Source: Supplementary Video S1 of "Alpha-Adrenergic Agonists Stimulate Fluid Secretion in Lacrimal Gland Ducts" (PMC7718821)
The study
The authors microdissect interlobular ducts from the exorbital lacrimal glands of 12 to 16 week old wild-type FVB/N mice, culture them overnight so that the cut ends seal and the lumen is closed, and use video-microscopy to test how adrenergic drugs act on them. Luminal volume is the readout for ductal fluid secretion.

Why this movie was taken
It illustrates the test of phenylephrine, an α1-adrenergic agonist (10 µM in most experiments, given with the β-blocker propranolol, 1 µM; the doses in this movie are not stated). Transmitted-light view, no fluorescent marker, one panel with two isolated duct segments. Printed labels give the time, bath solution and agonist: it starts at 1 min in HCO3(-) buffered solution without agonist and ends at 25 min in hypotonic solution without agonist. The paper does not explain the hypotonic step. No scale bar is visible.

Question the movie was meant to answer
Does the luminal volume or shape of the ducts change under the different labelled conditions, and if so, when and how?

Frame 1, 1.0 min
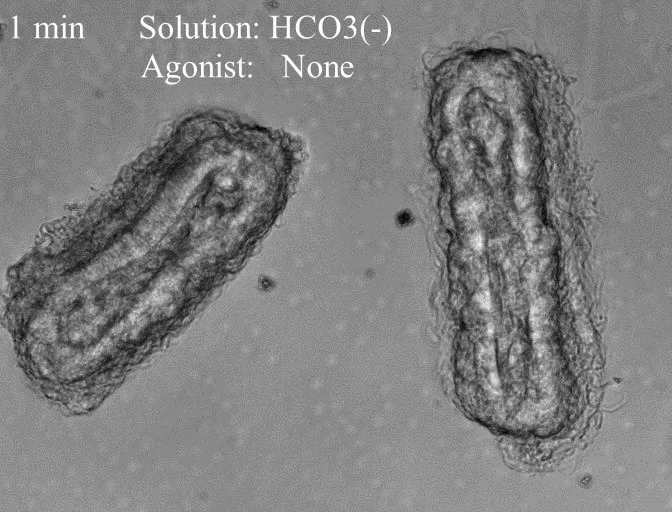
Each of these two interlobular duct segments is a sealed epithelial tube that can report its own secretion: fluid moved inward by the epithelium cannot drain away, so it should collect and stretch the lumen. In the gland, duct cells add to and modify the tear fluid made by acini. From other work on lacrimal and similar ducts, basolateral transporters such as NKCC1 and the Cl-/HCO3- and Na+/H+ exchangers load the cells with anions, which leave through apical channels, with Na+ and water following. Phenylephrine should act on α1 receptors. These typically couple through Gq to a Ca2+ rise that opens Cl- and K+ channels, although in mouse lacrimal ducts an NO/cGMP route is reported to matter more than Ca2+ (PMC11114615). The movie asks whether this drives fluid into the lumen.

At 1 min the ducts are unstimulated, in bicarbonate-buffered solution that supplies one of the anions they could secrete. Both have rounded, apparently closed ends and thick epithelial walls wrapped in frayed connective tissue, more abundant along one side of the right-hand duct. Each lumen takes up roughly half the width inside the sheath, and its inner border is irregular, especially in the right-hand duct. The lumens are therefore probably under little pressure, leaving room to widen, although a single frame cannot show whether slow basal secretion is under way.

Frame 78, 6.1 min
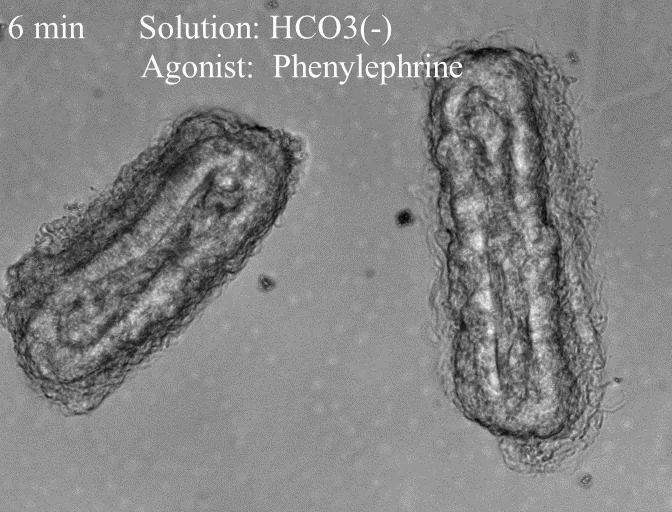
Neither duct has swollen or visibly changed shape between 1 and 6 min, although the label now shows phenylephrine in the same bicarbonate solution. The inner borders of both epithelia keep the same separation, the right-hand lumen keeps its irregular, folded outline, and the outer walls have not moved outward. Any basal secretion over these five minutes was therefore too slow to distend the lumen noticeably, or was balanced by absorption or leak, which makes the unstimulated ducts a steady baseline.

The lack of response says little yet about the agonist, because it was added at some unseen point in this interval, possibly just before this frame. α1 receptors typically raise Ca2+ within seconds, but fluid takes minutes to build up, and a slack, folded lumen could take in a little before its borders visibly separate. If phenylephrine drives secretion, the lumens should widen in the coming minutes.

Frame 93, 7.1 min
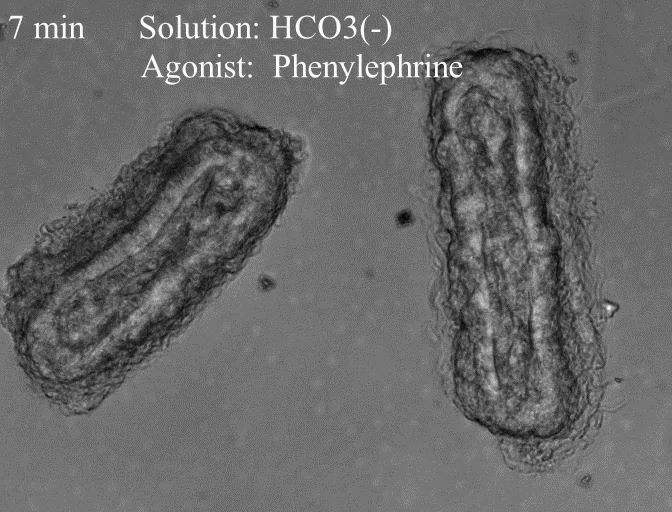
Both ducts have responded within about a minute of the first phenylephrine label: their lumens have widened by roughly 15%. In each duct the epithelial borders on the two sides of the lumen have moved apart, while the outer outline and length have stayed put, so the epithelium has thinned. The left duct shows this most plainly, where the pale layer next to the thick sheath is clearly narrower than a minute ago. The right duct widens by a similar fraction along its middle and lower half, which its irregular, folded lumen makes harder to see.

α1 stimulation is probably opening Cl- and K+ exit paths, through Ca2+ or the NO/cGMP route, so that anions, Na+ and water enter the lumen. Pressure alone would not easily thin a wall whose outer diameter and length are fixed, because flattened cells must spread somewhere. The cells have therefore probably lost volume as well, as KCl and water leave, an early response in other secretory epithelia. Contraction of the whole duct is unlikely, since the outer outline has not narrowed. A focus shift is also unlikely, because free particles beside the ducts stay equally sharp.

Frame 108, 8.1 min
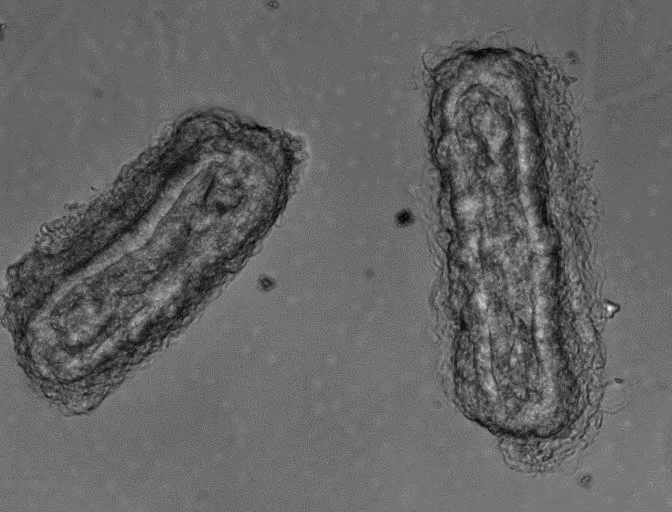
Both lumens keep widening, and are now about 30% wider than at 6 min. The opposite luminal borders have moved outward again in each duct, by about as much as in the previous minute, and the epithelium along the best-defined wall of the left duct has lost over a third of its thickness. The right duct takes part fully: its lumen is still irregular, but both of its borders have shifted outward along the middle and lower half. The outer outlines and the blind ends have stayed in place.

If the lumens are roughly round, this width gain means some 60% more cross-section, although one optical plane cannot give the volume. With the outer diameter fixed, the lumen has taken space given up by the epithelium, which fits cells losing KCl and water while fluid fills the lumen. The movie does not separate water coming from the cells themselves from water crossing them from the bath. A second, matching step in two ducts supports a real response to the agonist, although no untreated duct is shown. No condition label is printed in this frame, so continued phenylephrine exposure is assumed from the previous frame.

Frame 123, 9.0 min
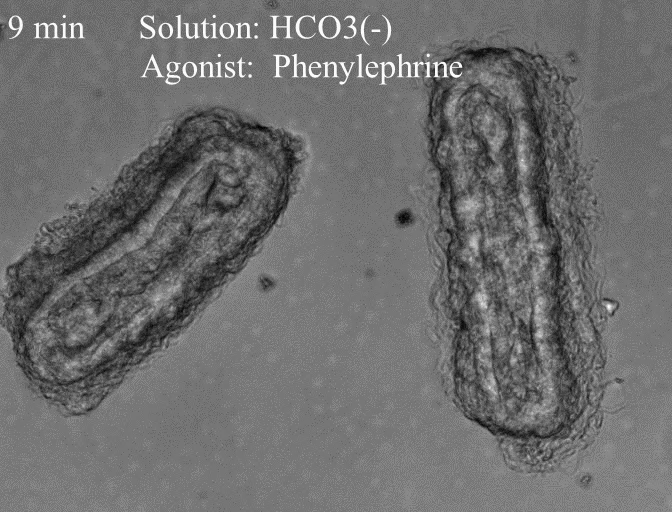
The rapid widening has stopped, and both lumens now hold most of what they gained. The left lumen stays about a third wider than at 6 min, with its epithelium still thinned. The right lumen has eased back slightly but remains about a quarter wider than before. Near the end of the left duct closest to its neighbour, the folds of the blind tip have become more distinct and open, as if fluid were parting apposed folds, and both blind ends of this duct may have started to move slightly outward.

The label confirms that phenylephrine is still present, as assumed in the last note. The response so far is therefore a fast step completed within about two minutes of the 6 min frame, with no sign yet of a steady ramp. Net fluid entry may have slowed because the cells have given up most of the KCl they can lose, or because absorption, leak or back-pressure now matches secretion. The slight retreat on the right could be early recovery of cell volume or some fluid loss.

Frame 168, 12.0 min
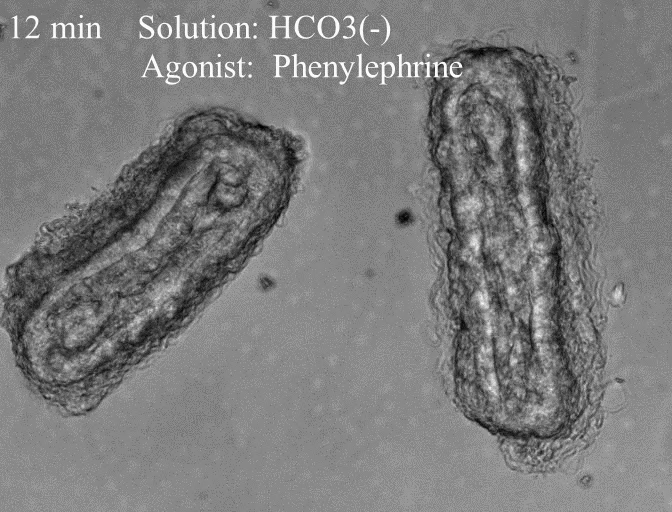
The ducts keep their widened lumens but add no more width during three further minutes of α1 stimulation. The left lumen is still about a third wider than at 6 min. The right lumen has slipped back a little more and settled at just under a fifth above its starting width. In the left duct the folds at both blind tips have become easier to trace, and its two ends have crept apart by about 1% of its length since 8 min, so it is growing slightly longer while its sides stay put. The right duct's outer outline has not measurably changed.

The small lengthening suggests that the left lumen is still gaining a little fluid, or is pressing on its ends, after its cells stopped thinning. The pale epithelium along its best-defined wall is very slightly thicker than at 9 min, so the cells may be regaining some of the volume lost at the start. With at least six minutes of agonist elapsed, the response is a fast step followed by a near-plateau. A brief burst of secretion, or continued secretion matched by absorption, leak or back-pressure, would both fit.

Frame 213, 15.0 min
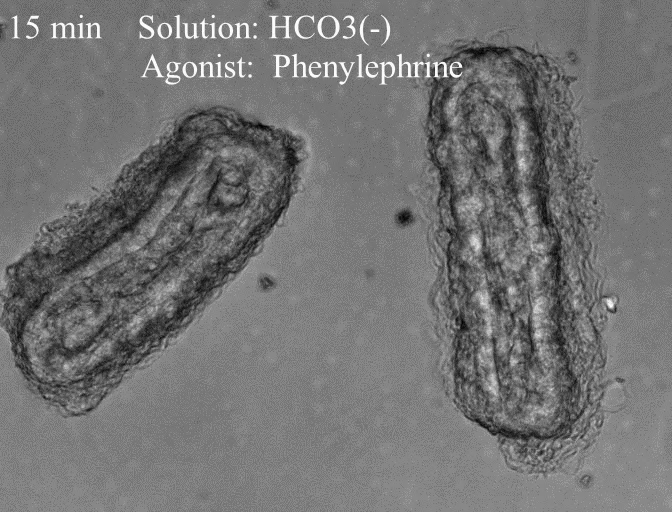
The ducts are holding the enlarged lumens they gained early in stimulation: with phenylephrine now present for at least nine minutes, the left lumen is still about 30% wider than at 6 min and the right about 15%. Since 12 min both have lost only a few percent of their width. The left epithelium has thickened very slightly but is still much thinner than before the response. The folds at its blind tips keep their positions, and its small gain in length is held. The right duct keeps its irregular lumen and its outer outline.

In a sealed tube, continuing net secretion should accumulate, so this plateau means that fluid entry and loss are now nearly balanced. Secretion may have ended after the early step, leaving its fluid trapped, or it may continue against absorption, leak or rising back-pressure. A third possibility is that the cells simply remain shrunken and fluid fills the space they vacated. The frames cannot tell these apart, nor show Ca2+ or cGMP. The lasting change does show that these ducts responded, so an inert or dead preparation is unlikely.

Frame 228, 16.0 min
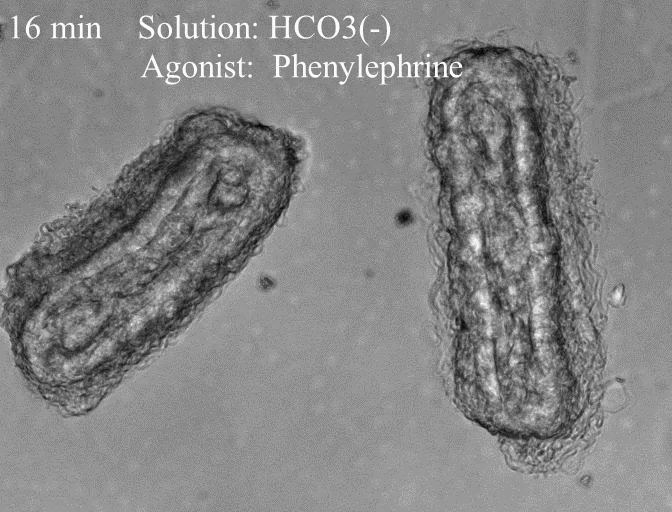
The ducts have kept the same enlarged lumens for another minute, at least ten minutes after phenylephrine was first labelled in the bath. In the left duct, the folds at both blind tips and the two luminal borders hold their spacing, and the epithelium between lumen and sheath stays thin. The right duct keeps its irregular lumen, still wider than before the response, and neither outer outline has moved.

This extends the plateau rather than explaining it. A second, slowly building rise in volume is becoming less likely, and the steady lumens also argue against strong net absorption, which should have drawn down the added fluid. The ducts therefore either retain what they secreted early or balance continuing secretion against loss. Removing the agonist could help to separate these, because a lumen kept wide only by active secretion should narrow afterwards.

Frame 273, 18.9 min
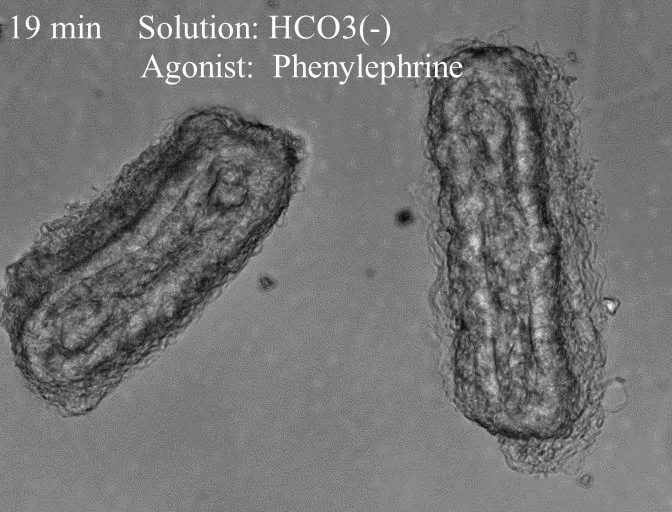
The ducts have nearly held their enlarged lumens for three more minutes, so the early gain has now survived about 13 minutes of labelled phenylephrine exposure. The left lumen has narrowed by only about 2% since 16 min and is still more than a quarter wider than at 6 min. The right has not changed and remains about 15% wider. The folds at the left duct's blind tips keep their spacing, and neither outer outline has moved. The image is slightly darker by 19 min, but this is a brightness change across the whole field rather than a change in the tissue.

The slight, slow narrowing on the left comes with a slightly thicker epithelium, so its cells may be regaining volume little by little, although the step is close to the limit of what can be seen. Ion and water fluxes across both epithelia are otherwise close to balance. The lasting offset fits either trapped fluid from an early burst or weak secretion that keeps pace with its losses.

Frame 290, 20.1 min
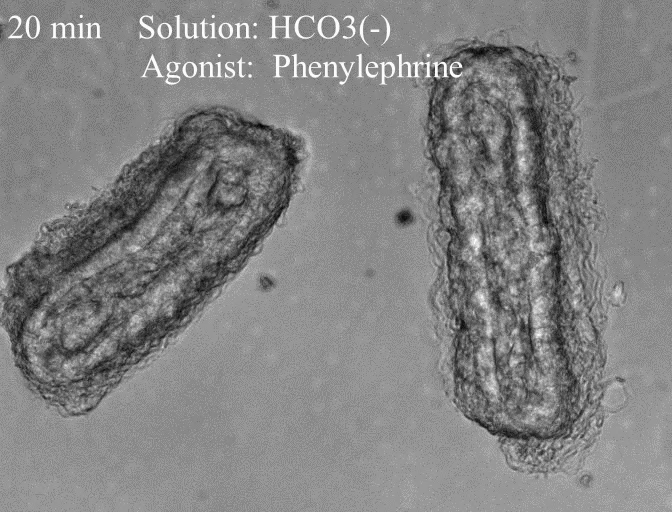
The ducts keep their widened lumens through at least 14 minutes of labelled phenylephrine, with no late second rise over this last minute. In the left duct, the luminal borders, the folds at both blind tips and the thinned epithelium closely match those at 19 min. The right duct keeps its irregular, moderately widened lumen, and neither outer outline has moved.

An early burst that then desensitised would leave just this picture if the sealed lumen trapped its fluid. Sustained secretion balanced by absorption, leak or back-pressure would look the same. In other experiments on ducts from the same gland, 10 µM phenylephrine produced measurable net secretion (PMC11114615), so a secretory origin for the early widening is plausible. Here, though, the lumens gained their width while the cells thinned, so part of that gain is probably space and fluid given up by the cells. This stable shape gives a clean reference for any change when the agonist is removed.

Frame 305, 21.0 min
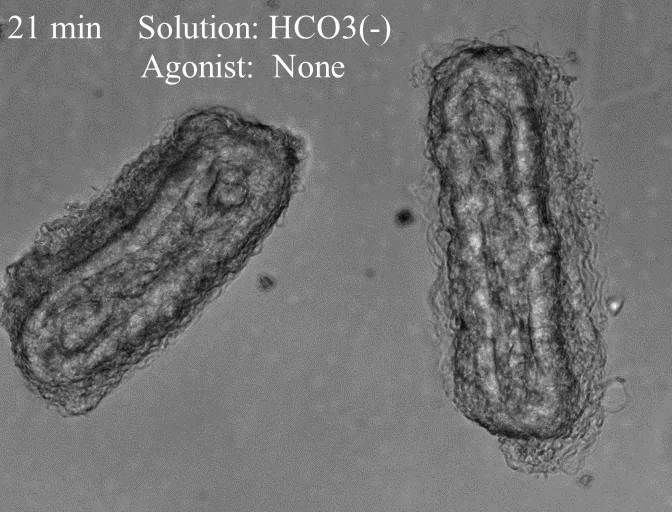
The ducts leave the phenylephrine period with their lumens still enlarged, the left by about a quarter and the right by about 15% in width compared with 6 min. The agonist label has just changed to none, in the same bicarbonate solution, after almost 15 minutes of labelled exposure. In the left duct, the luminal borders and the folds at both blind tips keep their spacing. The right duct keeps its irregular lumen, and neither outer outline has visibly moved. The darker field affects the background as much as the tissue, so it does not indicate a change in the cells.

This frame comes only seconds after the label switch, so it serves as the end point of stimulation rather than a test of washout. Agonist may still be leaving the bath and the connective-tissue sheath. If phenylephrine had been holding secretion in balance with losses, its removal should let the lumens narrow and the cells refill over the next minutes. Continued width would instead fit fluid that was secreted early and has stayed trapped.

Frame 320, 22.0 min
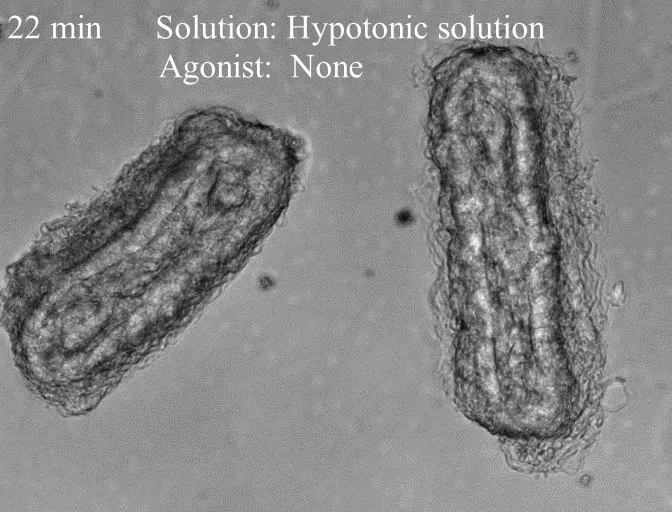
The ducts have not yet visibly responded to the drop in bath osmolarity: hypotonic solution is now labelled, but neither epithelium has thickened and neither enlarged lumen has changed width since 21 min. In the left duct, the blind-tip folds and luminal borders keep their spacing, and both ducts keep their outer outlines.

Water should enter the cells first, through the basolateral membrane, and then move on into the lumen, whose trapped fluid is now more concentrated than the bath. In other experiments, mouse lacrimal ducts given half-strength osmolarity gained luminal volume without any agonist (PMC11114615), so this step probably serves to check that the ducts are sealed and permeable to water. The switch came at an unseen point within this minute, so the bath may still be exchanging and the stability is not yet a negative result. It also came too soon for the separate washout comparison I proposed at 21 min, since any later change would mix agonist removal with osmotic water flow.

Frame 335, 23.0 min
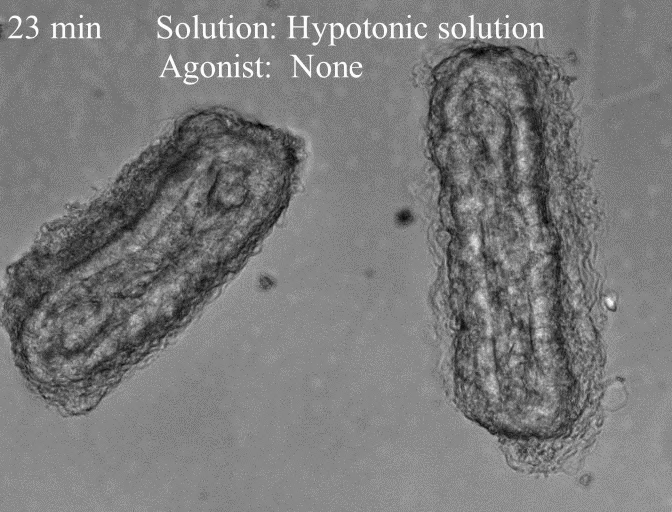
The ducts still show no clear osmotic response, although about a minute has now passed since hypotonic solution was first labelled. In the left duct, the blind-tip folds, the pale epithelial layer and the outer outline all keep their positions. Only the fine texture along the middle of its lumen has shifted, without the two borders moving apart. The right duct keeps its irregular lumen, and both lumens remain wider than before phenylephrine.

Epithelial cells with water channels usually begin to swell within tens of seconds once the osmolarity at their surface falls. Here, slow bath exchange, or delay across the connective-tissue sheath, probably means that the cells have not yet met the full drop. A mild drop, or early release of KCl to limit cell swelling, could also keep the change too small to see. The lumens have also not narrowed in the two minutes since the agonist label was removed, which fits trapped fluid better than a width maintained only by ongoing secretion, although agonist may linger and the solution has changed too.

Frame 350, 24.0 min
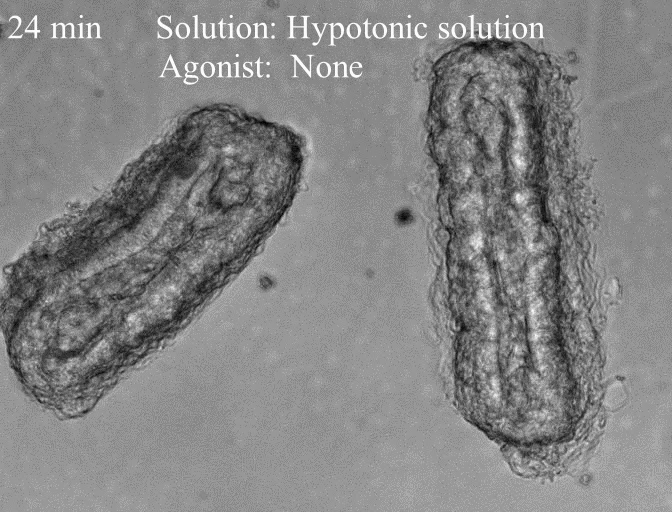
The epithelial cells are now swelling, most plausibly as hypotonic water enters them, and the lumens are giving up space. Both ducts have lengthened by 2 to 3%, with their blind ends pushing outward while free particles nearby stay put. In the right duct the walls are broader and both luminal borders have moved inward, so its lumen is back to about its width before phenylephrine. In the left duct the pale epithelial layer is also slightly broader, but its lumen has narrowed by only a few percent so far.

Water probably enters across the basolateral membranes faster than it leaves into the lumen or than KCl loss can correct, and the cells bulge inward as well as lengthening the tube. This is the reverse of the early phenylephrine response, when the walls thinned and the lumens opened inside a fixed outer outline. The delay fits the slow bath exchange suggested at 23 min. Agonist washout might contribute, but it would not explain the longer ducts. Where the luminal fluid went cannot be seen: it may have been absorbed, leaked out or shifted along the duct.

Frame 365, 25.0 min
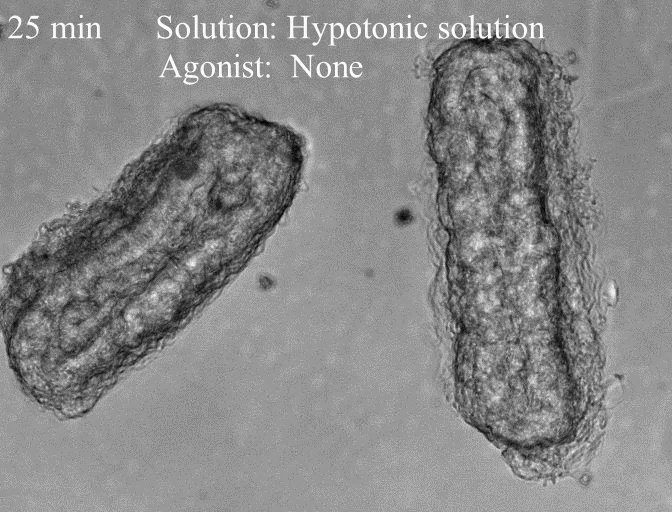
The epithelial cells keep swelling and now crowd both lumens rather than letting them fill. In the left duct the change is large this minute: its luminal borders move inward from both sides, undoing the widening it had kept since phenylephrine, and its pale epithelium is again as thick as at 6 min or slightly thicker. In the right duct, the dark inner borders that were traceable at 24 min have broken up, and the pale walls merge into a mottled mass across the middle. Its blind ends have moved outward again, while the left duct's outline has barely moved.

Water entering faster than the cells can shed KCl, inside a sheath that resists widening, would push their apical surfaces together. Tissue bulging through the focal plane could also blur the borders, so full closure of the right lumen is not proven. In other experiments hypotonic solution raised luminal volume in such ducts (PMC11114615), so longer observation might show the lumens refilling, but that is not seen here.

The movie thus ends with two opposite responses: under phenylephrine the walls thin and the lumens widen and stay wide, and in hypotonic solution the walls thicken and the lumens narrow. The ducts are living and water-permeable, but neither response proves how well the lumens are sealed.

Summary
Each isolated interlobular duct is a closed epithelial tube. Net ion secretion should draw water inward and distend the lumen, provided the ends are sealed. Both ducts were unchanged from 1 to 6 min, when phenylephrine was first labelled. Between 6 and 8 min both lumens widened by about 30% as the luminal borders moved apart, while the outer outlines and lengths stayed fixed, so the epithelium thinned. Anion, K+ and water exit triggered by α1 receptors, with loss of cell volume, is the likeliest cause. The response then levelled off: the right lumen eased back to about 15% above baseline by 15 min, and the left declined only slowly, still about 25% above it at 21 to 23 min. The left duct also lengthened by about 1% between 8 and 13 min. Removing the agonist label at 21 min brought no immediate reversal. Hypotonic solution was labelled at 22 min. From 24 min both ducts lengthened by 2 to 3%, their walls thickened and their lumens narrowed, first on the right and by 25 min on the left, returning to about their starting width or less. The cells were probably taking up water faster than they could lose solute.

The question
Yes. Both lumens widen under phenylephrine, mostly between the 6 and 8 min frames, and stay wider until 23 min without any clear change in outer diameter. Free particles beside the ducts stay sharp and in place and the opposite luminal borders move apart, so focus or drift does not explain it. Hypotonic solution acts in the opposite direction at 24 to 25 min: the ducts lengthen, the walls thicken and the lumens narrow, although the right-hand borders become too indistinct to measure well at the end. The timing fits α1-driven secretion, and net secretion to phenylephrine is reported for such ducts (PMC11114615). The movie has no vehicle or blocker control, and one optical plane cannot give luminal volume or show how much of the gain is fluid from the cells rather than from the bath.

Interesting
1. The lumens widen inside a fixed outer outline, so the epithelium gives up the space. The cells probably lose KCl and water early, which means that luminal widening may overstate transport across the epithelium. Confidence is high for the thinning, moderate for cell shrinkage. A cell-volume dye with a luminal dextran, with and without prazosin, would separate the two.

2. The response is a step of about two minutes followed by a plateau, not a ramp. Secretion may stop early and leave trapped fluid, or continue against absorption, leak or back-pressure. Confidence is high for the time course, low for the cause. Adding an α1 blocker or a second secretagogue during the plateau would test it.

3. Hypotonic solution narrows the lumens, whereas luminal volume rose in earlier work on such ducts (PMC11114615). Cell swelling may come first here, or the luminal fluid may be lost. Confidence is high for narrowing on the left, moderate on the right, and low for the cause. Faster, longer confocal imaging with a luminal dye would test it.

